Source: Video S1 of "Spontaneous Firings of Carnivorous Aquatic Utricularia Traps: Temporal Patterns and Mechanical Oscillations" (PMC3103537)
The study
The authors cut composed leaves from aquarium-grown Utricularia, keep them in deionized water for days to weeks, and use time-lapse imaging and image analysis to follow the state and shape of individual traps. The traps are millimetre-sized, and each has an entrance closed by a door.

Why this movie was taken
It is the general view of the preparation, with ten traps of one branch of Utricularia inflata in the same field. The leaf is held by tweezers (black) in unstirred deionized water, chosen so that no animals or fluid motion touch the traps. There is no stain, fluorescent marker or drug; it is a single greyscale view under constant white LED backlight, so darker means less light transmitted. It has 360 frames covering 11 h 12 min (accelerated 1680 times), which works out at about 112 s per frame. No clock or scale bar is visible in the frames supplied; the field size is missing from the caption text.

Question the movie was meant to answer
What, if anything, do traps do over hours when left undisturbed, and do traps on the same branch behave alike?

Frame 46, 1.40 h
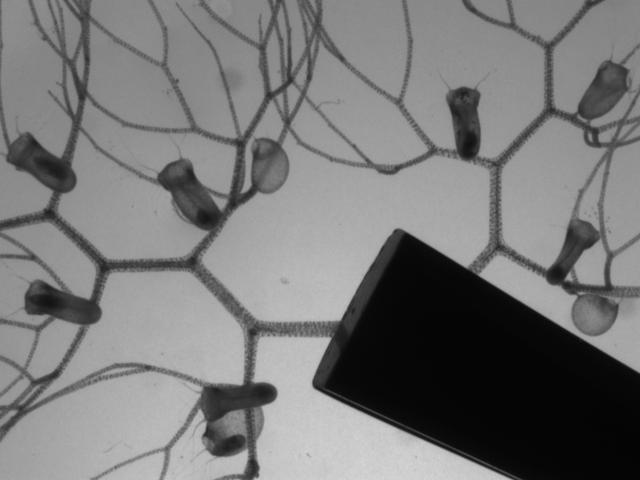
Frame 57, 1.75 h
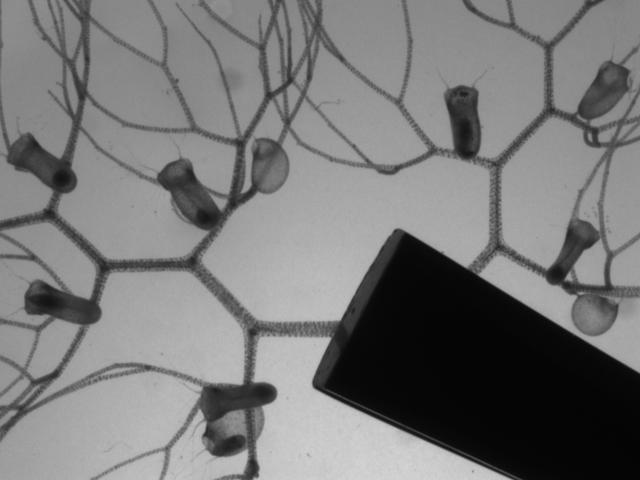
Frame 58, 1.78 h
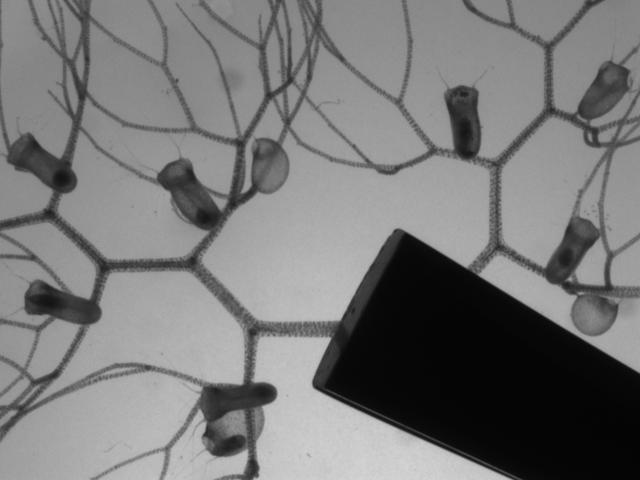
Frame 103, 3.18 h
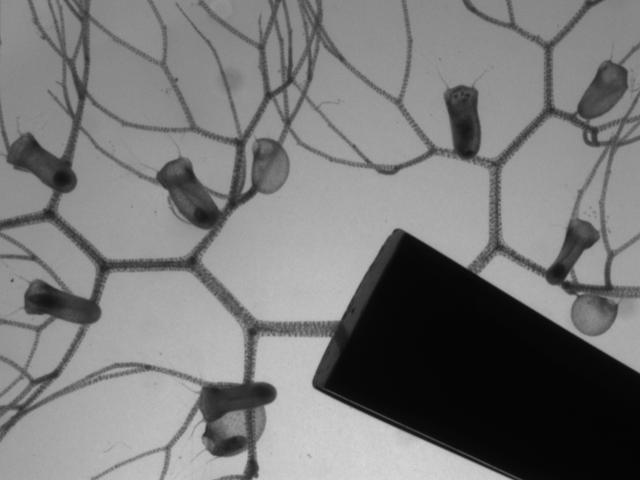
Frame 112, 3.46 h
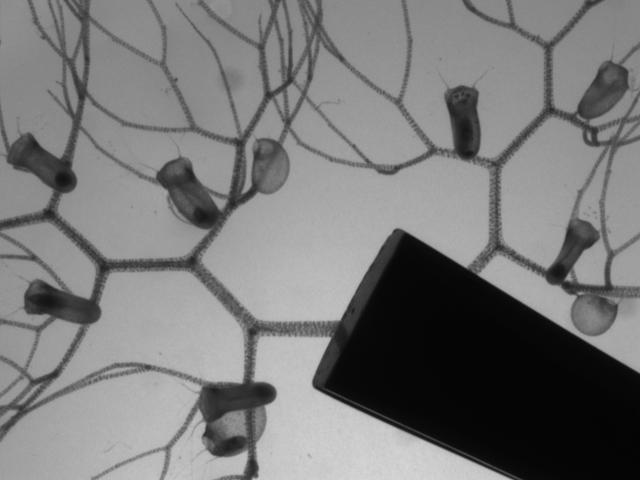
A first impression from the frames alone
Waiting time between firings lengthens in every repeating trap, although each keeps its own phase. In the noted firing times, the upper left trap's intervals grow from about 1.15 to 2.6 h. The upper right trap goes from about 1.7 to 2.2 h in an almost smooth series, and the face-on trap beside the tweezers from about 1.9 to 2.6 h. The edge-on trap beside the tweezers stays near 1.6-1.7 h and then takes 1.9 h. The mouth-up trap and the face-on trap beside the upper fork end in silences longer than any earlier interval. The traps are therefore not synchronised, but they slow in the same direction. Inference: a slow shared influence acts on independent oscillators, such as loss of ions or sugars to deionized water, leaf excision, or cooling. Wear of each door with repeated firing is the alternative. Spontaneous firing is known from other work; the common drift is the less obvious part.

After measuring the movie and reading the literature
Some bladderwort traps slow down, as paper reports
Four of six repeatedly firing bladderwort traps on one leaf waited longer between spontaneous firings over 11 hours, but not all six did, no shared cause was tested, and the paper already describes such slowing.

What could not be tested comes first. A shared cause needs other leaves, a change of bath, or a way to separate time from firing number. None exists here: the two correlate at 0.99 or more in every trap. One test that could be run, adding waits from before the movie, came out against the claim.

A bladderwort trap pumps water out, its walls cave in, and when its door gives way it refills at once. These refillings are unmistakable single-frame jumps. Six traps repeat. Three lengthen their waits at every step: upper left 1.15 to 2.55 h, upper right 1.68 to 2.21 h, and the face-on trap by the tweezers 1.90 to 2.61 h, the last on three intervals only. The face-on trap by the fork lengthens with one reversal. The edge-on trap by the tweezers falls and then rises (1.71, 1.56, 1.56, 1.65, 1.93 h). The mouth-up trap gives two near-equal waits. So four of six, pooled p about 5e-5.

In five of the six, however, the wait before the first seen interval was longer than that interval; two are well matched from recovery under way at frame 1, one is rough, and two are plain silences. With these, p is 0.012, or 0.15 without the upper left trap. Phases look independent (p=0.74).

What lengthens differs between traps. In the upper left trap (after its first cycle) and the face-on trap by the tweezers, half-recovery barely changes and deflation has stopped well before firing, so the added time is spent fully set. The upper right trap is mixed: early recovery is constant, the late tail slows. In the fork trap recovery itself slows as waits grow. The closing silences also differ: the mouth-up trap sets and waits, the fork trap stays inflated. That a drifting door threshold or pump ceiling lies behind the waits is inference; pressure was not measured.

The source paper has the main result. It says regular traps often drift to longer periods, plots it in Fig. 2B and, for bursts, Fig. 4C, finds deflation time unrelated to interval in Fig. 8, and explains slowing by the ratio of buckling to pumping pressure in Fig. 10. It reports no effect of temperature variation and describes traps that stop. All figures and Table 1 were opened.

Video S2, another species firing in bursts, shows no lengthening within bursts. Left as new is only the count on this leaf, four of six in 11 h, from one movie and sensitive to where the record starts. This is an ordinary result for this paper.

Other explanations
1) Shared slow influence on all traps (ions, sugars, excision, cooling). For: A, C, E, G lengthen within the same 11 h (4 of 6). Against: F is U-shaped; 5 of 6 traps had a longer wait before their first seen interval; drift differs from about 2 to 18% per h. The paper kept constant light, saw no effect of temperature variations and leaves lived over three weeks. Needs comparison of baths; cannot be run. About 12%.
2) Door wear or imperfect reseating with each firing. For: the paper names reseating as a source of fluctuation. Not testable here (number and time are confounded). A possible contributor, about 30%.
3) Slower or leakier pumping. For: C (rho 0.8 between interval and half-recovery), E's late tail, A's smaller inflation jump (129.5 to 81 px; may be rotation). Against: half-recovery flat in A after its first cycle, E, F, G. About 20% as general cause, about 60% in C.
4) Window effect: the record starts at an arbitrary point, and C's 16-frame first interval looks like a two-firing burst. For: p rises to 0.15 without A once earlier waits are added. Against: A and E rise at every step. About 60% that it inflates the 'all traps' claim.
5) Terminal silences are not an extreme of slowing. D resets fully, waits, then slowly relaxes; C after frame 262 recovers only about 15% and stays inflated. Two kinds are seen; causes are untested.

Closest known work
PMC3103537 (opened, source; nearest). Same: upward period drift, traps differing on one leaf, steady deflation time, waiting state. Differs: no trap-by-trap count for Video S1. What is left as new is only that count, 4 of 6 lengthening in one 11 h window, and it weakens when earlier waits are added. It also differs in stating deflation time as a trap constant, whereas C slows here. PMC4717191 (opened, passages): review listing metronomic, random and bursting traps as trap-individual; no shared drift in the passages read. PMC9590445 (opened, passages): mentions spontaneous triggering; nothing on drift there. PMC5608911 and PMC5431978: search results only, not opened. Four searches gave no paper on shared drift; the Adamec papers cited in the review were not opened.

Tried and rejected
Came out against the first reading: adding pre-movie waits (p=0.15 without A); F's series; C's slowing recovery. My own earlier claim that recovery is unchanged in all clear cases was too wide; a template independent of the next firing narrowed it to A (after cycle 1) and G, with E mixed and C against. The dwell times of a check use the next firing as zero and so depend on interval; I no longer rest on them (A's last value, 38, also fell from 49).
Exponential time constants: A 30, 24, 18, 18, 21, 22 frames, D 43, 40, 52, F 19 falling to 16, G 7, 12, 8, 15; G doubles between first and last, but noisily.
Thresholded area is unreliable for C, E, H, I, J. Back-matching failed for A, C and D. J frames 20 and 324 are movements of the dark content without whole-trap inflation and were not counted; other small peaks (A 54, D 74, G 34) show no inflation in the pairs of a check. Synchrony tested and rejected.

